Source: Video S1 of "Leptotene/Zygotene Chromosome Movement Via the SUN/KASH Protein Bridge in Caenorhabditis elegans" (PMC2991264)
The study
The authors use live imaging of the C. elegans germline to follow the inner nuclear envelope protein matefin/SUN-1 during early meiotic prophase (leptotene/zygotene, the gonad's transition zone), in wild type and in meiotic mutants.

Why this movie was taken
It is part of the basic description, without a meiotic mutation. Worms carry a functional SUN-1::GFP transgene in a sun-1 deletion background. Three panels show the same field: left, merge of SUN-1::GFP (green) and chromatin stained with Hoechst 33342 (blue); middle, chromatin alone (grey); right, SUN-1::GFP alone (grey). Bright SUN-1 foci and patches are taken as sites where chromosome ends attach to the nuclear envelope. General methods: adult hermaphrodites mounted in levamisole, stacks at 1 µm steps shown as maximum intensity projections, every 5 s for 15 min; whether this two-colour movie of 100 frames used the same timing is unsure, and no clock is printed. Scale bar 2 µm.

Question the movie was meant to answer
How do the SUN-1::GFP signals and the chromatin behave over time in these nuclei, and how do they relate to each other?

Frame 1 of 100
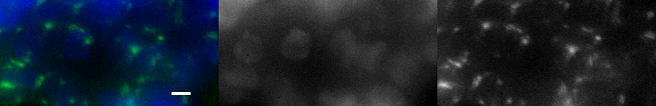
These are germ cell nuclei in the *C. elegans* transition zone, where each chromosome must find and pair with its homologue. SUN-1 spans the inner nuclear membrane and, in other work, binds the outer-membrane KASH protein ZYG-12, which engages dynein and microtubules. Chromosome ends carrying pairing centres, bound by ZIM/HIM-8 proteins, connect to this bridge, so cytoplasmic motors can pull chromosomes from outside an intact envelope. The transgene supplies the only functional SUN-1, so the GFP should report the working protein. The movie asks whether SUN-1 assemblies move, meet and separate, and whether the chromatin moves with them.

At the start, SUN-1 is already concentrated into discrete foci and larger patches, as expected once meiotic prophase has begun; before meiosis it lines the envelope more evenly. Several foci form an arc along the edge of one rounded chromatin mass about 3 µm across, which fits attachment at the nuclear periphery. The broad, bright aggregate in the close-up probably holds several chromosome ends gathered together, though overlapping foci in a projection could look the same. Hoechst shows hazy chromatin masses without resolvable individual chromosomes, so end attachment is inferred from SUN-1. One frame cannot yet show movement.

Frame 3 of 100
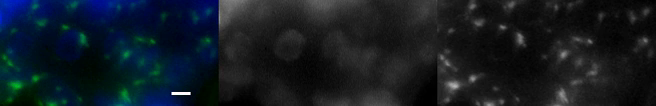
SUN-1 assemblies are moving within the envelope, meeting and changing shape from one frame to the next. Along the edge of the rounded nucleus, the arc of foci draws together: by the second frame much of its signal sits in one brighter patch, which is elongated in the third, while a small focus stays apart. In a nearby group, SUN-1 gathers into a compact cluster, then spreads into a short line of two patches. Probably dynein pulls attached chromosome ends together and apart through the SUN-1/ZYG-12 bridge, though neither motors nor ends are labelled, and foci crossing at different depths could mimic a meeting.

The nuclei shift together by about 0.7 µm, probably sample drift, but the arc's rearrangement is relative to its own nucleus. Its chromatin mass stays round, so no matching chromosome movement is resolved yet. The large aggregate persists while becoming more compact, suggesting that some groupings outlast these brief encounters.

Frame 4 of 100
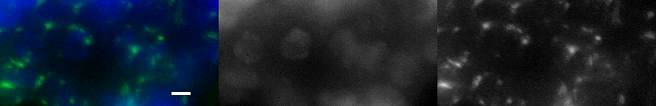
The germ cells show nothing new here: every SUN-1 focus and every chromatin mass is back exactly where it was in the opening frame, down to the sample's position, so this is almost certainly the first time point shown again. No set of living nuclei would restore all its foci and reverse its drift in one step while everything else keeps changing. SUN-1 on the rounded nucleus therefore has not been seen to come apart again, and the gathering of its arc still stands.

Whether such groupings are reversible remains open. If they are, that would suit homologue searching, since attached ends could meet several partners before a match is stabilised, but the evidence has to come from later frames.

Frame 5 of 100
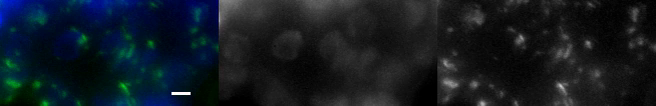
SUN-1 on the rounded nucleus is more tightly grouped than before the repeated opening frame. The elongated patch has become a short bar beside a rounder patch, slightly farther along the same flank, and the small focus that had stayed apart is no longer seen, so it may have joined them or left the imaged depth. The pieces remain distinguishable, so they are probably close together rather than fused. Motors pulling several attached ends toward one region would give this.

In the neighbouring nucleus, a compact patch gives way to several short, separate bars. This may be dispersal, but its chromatin has become clearer at the same time and a broad, diffuse SUN-1 patch has appeared over another nucleus, so a change of focal depth could also reveal different assemblies. The rounded chromatin mass keeps its size and outline while SUN-1 redistributes around it, again showing no matching large-scale chromatin movement.

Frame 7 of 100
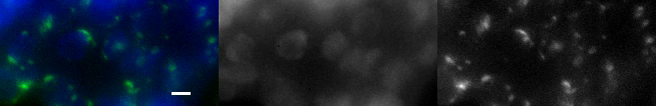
SUN-1 on the rounded nucleus spreads again without leaving its side of the envelope. The bar and adjoining patch pull into a short curved streak, then a continuous arc about 2 µm long that follows the chromatin edge. The attached ends, if SUN-1 marks them, are probably being strung out along one region rather than scattered over the nucleus. Chromatin looks slightly brighter and drawn out beneath this arc, the first hint that the mass may be biased toward the SUN-1 side, although uneven focus could also do this.

On the neighbouring nucleus, the bars beside the chromatin give way to a patch at the opposite edge, then one overlying the chromatin, probably on an envelope face nearer or farther in depth. This could be one assembly travelling or different ones entering focus. Elsewhere a bright bar rounds up into a compact focus, then lengthens again, with fainter foci alongside, so SUN-1 assemblies are repeatedly remodelled as well as moved.

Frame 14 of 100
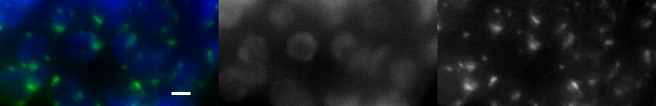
SUN-1 on the rounded nucleus completes two rounds of separation and joining, and ends as one broad patch. The arc first condenses into a bright, tailed patch, then resolves into a streak and a rounder focus. These link into a curved band, partly separate, then gather again. Allowing for about 1 µm of nuclear drift, the SUN-1 signal also shifts along the envelope from one shoulder of the chromatin toward its flank. Motors probably slide attached ends within the membrane, bringing them together without locking them there.

On the neighbouring nucleus, a diffuse patch over the chromatin gives way briefly to a compact, brighter one nearer its edge, then to an elongated patch back over it. This suggests a rapid excursion of over 1 µm, or different assemblies entering focus.

The rounded chromatin mass keeps its size and looks round again, so the drawn-out edge I noted earlier was not sustained. The large aggregate elsewhere persists, though a second patch now lies beside it.

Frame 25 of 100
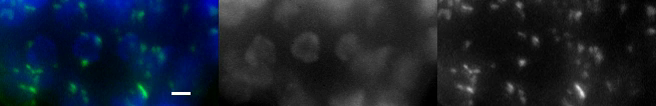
SUN-1 on the rounded nucleus now divides, and its two parts end up far apart on the envelope. The broad patch stretches along the flank, then resolves into two assemblies. One moves toward a shoulder, with a fainter focus beyond it, while the other slides around to the far edge, leaving nearly 3 µm between them. The confinement to one side that I noted earlier was therefore temporary. Probably motors pulled separate groups of attached ends in different directions.

Another group does the opposite: two compact assemblies about 2 µm apart draw together and join into a long curved band, first still two-lobed, then a shorter, straighter bar. This band lasts for several frames, so some contacts may hold longer, though lasting contact does not prove pairing. Elsewhere, a diffuse bright patch resolves into several thin bars, so it probably held several assemblies.

The rounded chromatin mass keeps its outline around a darker interior, probably the nucleolus. Ends can evidently travel widely without visibly deforming it.

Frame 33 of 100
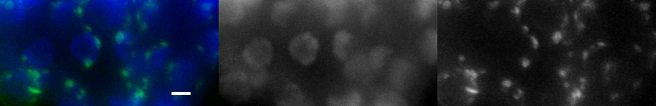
SUN-1 at the far edge of the rounded nucleus is now pulled outward, and the chromatin yields towards it. The focus starts on the chromatin edge, about 1.7 µm from the nucleus centre, stands off to about 2.7 µm midway, then snaps back to the edge within two frames. As it reaches farthest, the chromatin bulges after it as a blunt tip of about 0.4 µm, which shrinks to a slightly uneven circle once the focus returns. Outward tension on an attached chromosome probably draws out this tip, so end movement can deform the mass after all. The envelope itself may be drawn out, or chromatin may lie inside a larger envelope; it is not outlined here. Meanwhile the shoulder group stretches into a streak, slides along the flank and compacts again, without rejoining the distant focus.

Elsewhere, SUN-1 in a curved cluster opens into a ring, closes into a bar about 2 µm long, then splits into pieces nearly 2 µm apart. The bright bar that had lasted several frames also breaks into dimmer foci, so even longer contacts are reversible. Beside the neighbouring nucleus, a streak condenses into one bright patch, showing that grouping continues alongside release.

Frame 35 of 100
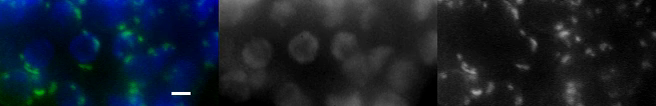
SUN-1 on the neighbouring nucleus is now dispersing, while SUN-1 on the rounded nucleus is more settled. Beside the neighbouring chromatin, the bright patch shifts nearly 1 µm, extends a tail, then resolves into two adjacent patches with a separate focus nearby. A second assembly moves over 1 µm toward them and becomes an oblique bar, if it is the same one throughout. Motors are probably drawing some attached ends apart while bringing others closer. This chromatin changes from an elongated mass to an open crescent, then a broader ring-like outline; pulling could contribute, but so could a focus change.

On the rounded nucleus, the flank streak barely moves relative to the chromatin, so movement is not uniform around the envelope. The far-edge focus flattens into a short bar, leaving a narrow gap as the chromatin becomes rounder. The chromatin may have relaxed inward while its ends stayed attached, although the bar could belong to another nucleus.

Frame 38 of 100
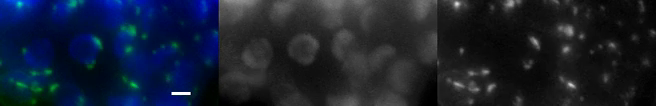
SUN-1 in the cluster near the left-hand chromatin mass exchanges and regroups quickly, with neighbouring assemblies doing opposite things at once. One band, about 2 µm long, contains two parallel strands. It separates into a bar and a rounder patch, rejoins as a band of several close pieces, then parts again into two foci about 1.5 µm apart. Nearby, a compact patch holds, gives way to a bar nearly 2 µm long, then to two separate pieces. Motors probably pull grouped ends apart along the envelope, while a small focus alongside stays nearly fixed, so the whole nucleus is not simply rotating.

On the rounded nucleus, the far-edge bar curves along the chromatin edge, compacts, then curves again. This supports its belonging to this nucleus, a point I had left open. The flank group lengthens and shortens without leaving its side, and the chromatin outline looks only slightly angular there. The neighbouring chromatin returns to a crescent, so its ring-like outline was transient or a focus effect.

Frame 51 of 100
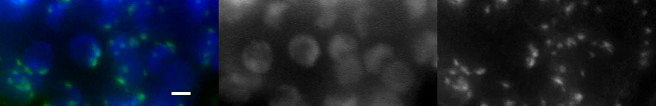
SUN-1 on the rounded nucleus brings its two long-separated groups back together. They first come closer, and the far-edge focus sends a strand along the chromatin edge toward the flank group, almost closing the arc. Both then compact and part to about 3 µm, before the flank group lengthens again and the distant focus returns, leaving two lobes about 1 µm apart. Opposing motor pulls probably drive this approach, retreat and reunion, so separated ends can meet again; the lobes remain distinct, and pairing is not shown. The chromatin becomes brighter on the SUN-1 side early in the interval and stays so, its outline slightly drawn out toward the distant focus while the groups are far apart. As they reunite, the brighter sector begins to turn toward the meeting place, so chromosomes are probably gathering behind their attached ends, although improving focus could sharpen the contrast.

On the neighbouring nucleus, SUN-1 goes the other way: bright patches become a faint cluster, then several small, scattered foci. One nucleus farther along shows a clearer chromatin crescent with SUN-1 near its edge, resembling the clustered chromatin known from the transition zone, though it may simply have come into focus.

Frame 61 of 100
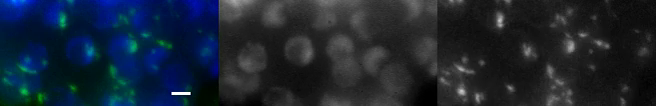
SUN-1 on the rounded nucleus finishes its reunion, and the chromatin swings with it. The two lobes first sit near the meeting place, then close up, pass through a short chain and become one broad patch farther back along the flank. The brighter chromatin sector turns toward the lobes over the first two frames and then swings back by about 40 degrees, each time about one frame behind SUN-1, around a darker interior. That delayed tracking makes a focus artefact less likely and supports chromosomes being towed by their attached ends, although the outline stays round.

SUN-1 on the neighbouring nucleus regathers, reversing the scattering described last time. Two of its foci give way to one diffuse patch within about two frames, which then becomes compact and brighter over the rest of the interval, ending about 1.5 µm long near the chromatin edge. Motors probably bring more attached ends together there, though focus could add brightness. A small bar nearby stays separate throughout, so proximity alone does not make assemblies join.

On the nucleus with crescent-shaped chromatin, a streak compacts into a patch for several frames, then stretches out again, so release continues alongside grouping.

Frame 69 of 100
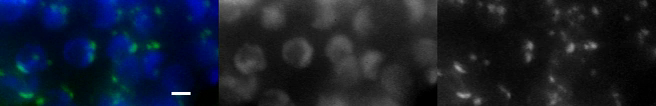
SUN-1 on the rounded nucleus loosens and is re-formed without leaving its flank. The broad patch compacts, breaks into a cluster of close pieces, gathers into a curved patch, then draws out into two lobes along the chromatin edge. Chromatin beneath stays brighter throughout, as a crescent around the darker interior, so its bias towards the SUN-1 side outlasts each grouping.

In the left-hand nucleus, SUN-1 holds a bar at one edge while a fainter, separate assembly moves from about 1 µm to about 2 µm away across the nucleus face. The chromatin, at first gathered beside the bar, spreads into a brighter band toward the departing assembly, as if strung between two groups of attached ends; an end cannot be traced along it.

On the neighbouring nucleus, the patch that had grown becomes smaller, then sends a tail along the envelope and retracts it. A second bright patch approaches to about 1.3 µm, arches, then splits and ends over 2 µm away. It lies nearer the crescent-shaped chromatin, so the two probably belong to different nuclei, and this approach cannot be a pairing attempt.

Near another, initially notched chromatin mass, a SUN-1 streak compacts for several frames, then spreads into pieces, while the chromatin becomes rounder; focus may contribute.

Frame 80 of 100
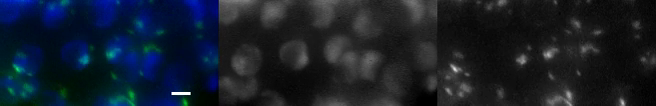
SUN-1 on the rounded nucleus gathers fully again after a spell as three close pieces. The two lobes first part into a small cluster, line up as a streak, then compact into one patch lower on the same flank, leaving a faint focus about 1.4 µm behind. The brighter chromatin crescent stays beneath SUN-1 and turns towards the final patch as it forms, although that last shift rests on one frame.

On the neighbouring nucleus, SUN-1 makes a fast switch: the patch at one chromatin edge gives way within two frames to a bright bar about 2.4 µm away, with weaker foci left over the chromatin. Motors may have pulled one group across the envelope, or another assembly may have come into focus. The new assembly then persists, bending, compacting and extending a curved tail.

In the left-hand nucleus, the separate assembly moves out to nearly 3 µm from its bar, with a bright chromatin band still between them, then comes back; the chromatin ends concentrated beside the bar. Chromosomes there probably follow shifting attachments too. In the nucleus just beyond it, a long-held bar rounds up, unfolds into a bent ribbon and disperses into several foci, so even stable groupings remain reversible.

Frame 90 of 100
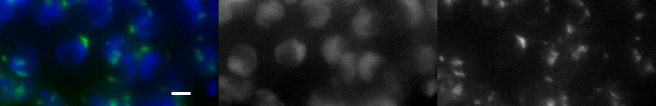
SUN-1 on the rounded nucleus now makes a sustained run, and the chromatin follows. Two adjacent pieces merge, then the patch slides nearly 2 µm along the flank to the opposite shoulder, fastest midway, staying compact or slightly drawn out. The brighter chromatin sector shifts the same way by about 45 degrees over several frames but trails SUN-1 by one to two frames, and the outline briefly points toward that side. This repeats, over a longer run, the delayed co-movement seen as the two lobes reunited. Motors probably haul a group of ends along the envelope, with the attached chromosomes following; rotation of the whole nucleus could look similar, though a lag argues against simple rigid rotation.

On the neighbouring nucleus, SUN-1 remains a broad patch over the chromatin, rounding and elongating while small foci nearby stay separate. Near the crescent-shaped chromatin, an arc compacts, stretches, condenses again and then loosens. On the left-hand nucleus, a bright bar breaks into several dimmer pieces, yet the chromatin stays strongly concentrated beneath them, a second nucleus in which the bias outlasts one grouping.

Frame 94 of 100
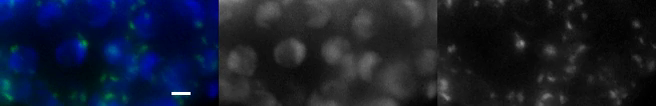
SUN-1 on the rounded nucleus stays at the shoulder it reached in its run, but the group is stretched and released there. The tailed patch compacts, then over two frames draws out ahead into a thin streak about 2 µm long, whose leading tip stands clear of the chromatin edge while its brighter rear stays against it. Within one frame the tip is lost and a dimmer round patch remains near the rear end. Probably motors strung out the leading ends, which then sprang back or let go. The brighter chromatin sector stays on the SUN-1 side throughout, so the bias outlasts the stretch.

On the left-hand nucleus, SUN-1 bars over the chromatin give way to arcs and foci at its margin, ending mainly as one focus. Its brighter chromatin turns by a few tens of degrees toward that side, which fits chromosomes following their ends there as well.

SUN-1 near the crescent-shaped chromatin lengthens into an oblique streak, then fragments, while the neighbouring nucleus keeps its patch. A chromatin mass appearing nearby has probably entered the imaged depth, so some dimming and reshuffling may be a focus effect.

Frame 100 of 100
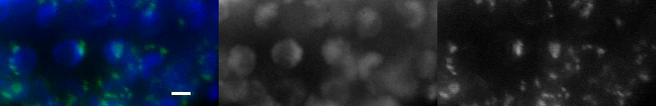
SUN-1 on the rounded nucleus is strung out again, then regathers farther down the same flank. The round patch becomes a curved streak nearly 2 µm long within one frame, holds that form for about three frames, then shortens, breaks into close pieces and ends as a broad patch. This quick re-extension makes it likelier that the leading ends had sprung back last time than let go. The brighter chromatin stays beneath SUN-1 and finishes concentrated beside the patch, with the outline slightly pointed there, so attached chromosomes probably still feel the pull.

The neighbouring nucleus keeps its broad patch, which changes shape without splitting. Near the crescent-shaped chromatin, an oblique streak disperses within a frame. The left-hand chromatin loses contrast as haze increases, but its brighter part stays on the new side and spreads a little farther round, toward the SUN-1 focus there, so that shift is kept.

Overall, SUN-1 assemblies keep joining and separating, while chromatin follows them partially and about a frame late. Homologue pairing itself remains unseen.

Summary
In transition-zone germ cells, SUN-1 spans the inner nuclear membrane and, from other work, links chromosome ends through ZYG-12 to dynein and microtubules, so cytoplasmic forces can move chromosomes inside an intact envelope (PMC6823321). Times assume 5 s per frame, which is unconfirmed. Frame 4 repeats frame 1 and shows no event.

SUN-1 was already in foci and patches at the start. On the rounded nucleus, these formed an arc by frame 7 (about 30 s) and split into groups nearly 3 µm apart by frame 25 (2 min). At frames 28–30 the far focus stood about 1 µm off the chromatin edge, then snapped back. The groups approached again by frame 51 (about 4 min) and formed one flank patch by frame 61 (5 min). That patch loosened and regathered, then slid nearly 2 µm between frames 80 and 90 (about 6.5–7.5 min). It was strung out and regathered by frame 100 (about 8 min).

Chromatin mostly kept its round outline, but bulged about 0.4 µm toward the outward focus at frames 29–30. It was brighter on the SUN-1 side from about frame 40 and swung with SUN-1 at frames 51–59 and 80–90. Other nuclei regrouped on their own schedules.

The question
The movie answers largely, within the limits of two labels. SUN-1 assemblies move along the envelope, join and separate repeatedly (frames 5–25 and 38–61). Chromatin responds less and slightly later. On the rounded nucleus its brighter sector follows the SUN-1 direction with about one frame's delay from frame 50 onward; the neighbouring nucleus shows the same delay, while SUN-1 in one of these nuclei does not predict chromatin in the other. On the left-hand nucleus, chromatin forms a band between two separating SUN-1 groups (frames 67–76) and then gathers beneath SUN-1. This supports a mechanical link in three nuclei. Whole-nucleus rotation and focus changes are not fully excluded, though a lag argues against rigid rotation, and strong rotations are described for mouse rather than worm (PMC6823321). Individual chromosomes, attached ends, motors and pairing cannot be seen.

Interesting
1. Chromatin lags SUN-1 by about one frame and keeps its bias while patches loosen and re-form. Chromosomes may act as a compliant, viscous load that filters fast end movements; in other imaging, attached X-chromosome ends moved vigorously while the rest of the chromosome stayed relatively static (PMC6823321). Confidence is moderate, from two nuclei with the same delay and a sampling interval no finer than the delay itself. Tracking a labelled chromosome locus and its pairing centre in 3D would measure the delay and test for rotation.

2. Assemblies on one envelope behave differently: between frames 33 and 38 a small focus stayed nearly fixed while neighbours separated. Attachments may differ in motor load or microtubule contact. Confidence is moderate, since depth is lost in projection. Imaging SUN-1 with ZIM/HIM-8, dynein and microtubules, then perturbing dynein, would test this.

3. SUN-1 is sometimes pulled away from the chromatin edge: outward at frames 28–30, and as the leading tip of a streak about 2 µm long at frames 92–93, springing back each time. The envelope may be drawn out locally along microtubules that leave the nucleus. The displacements are fairly certain, the cause a guess. Marking both nuclear membranes and microtubules during fast volumetric imaging would show whether the envelope deforms or chromatin lies inside a larger one.

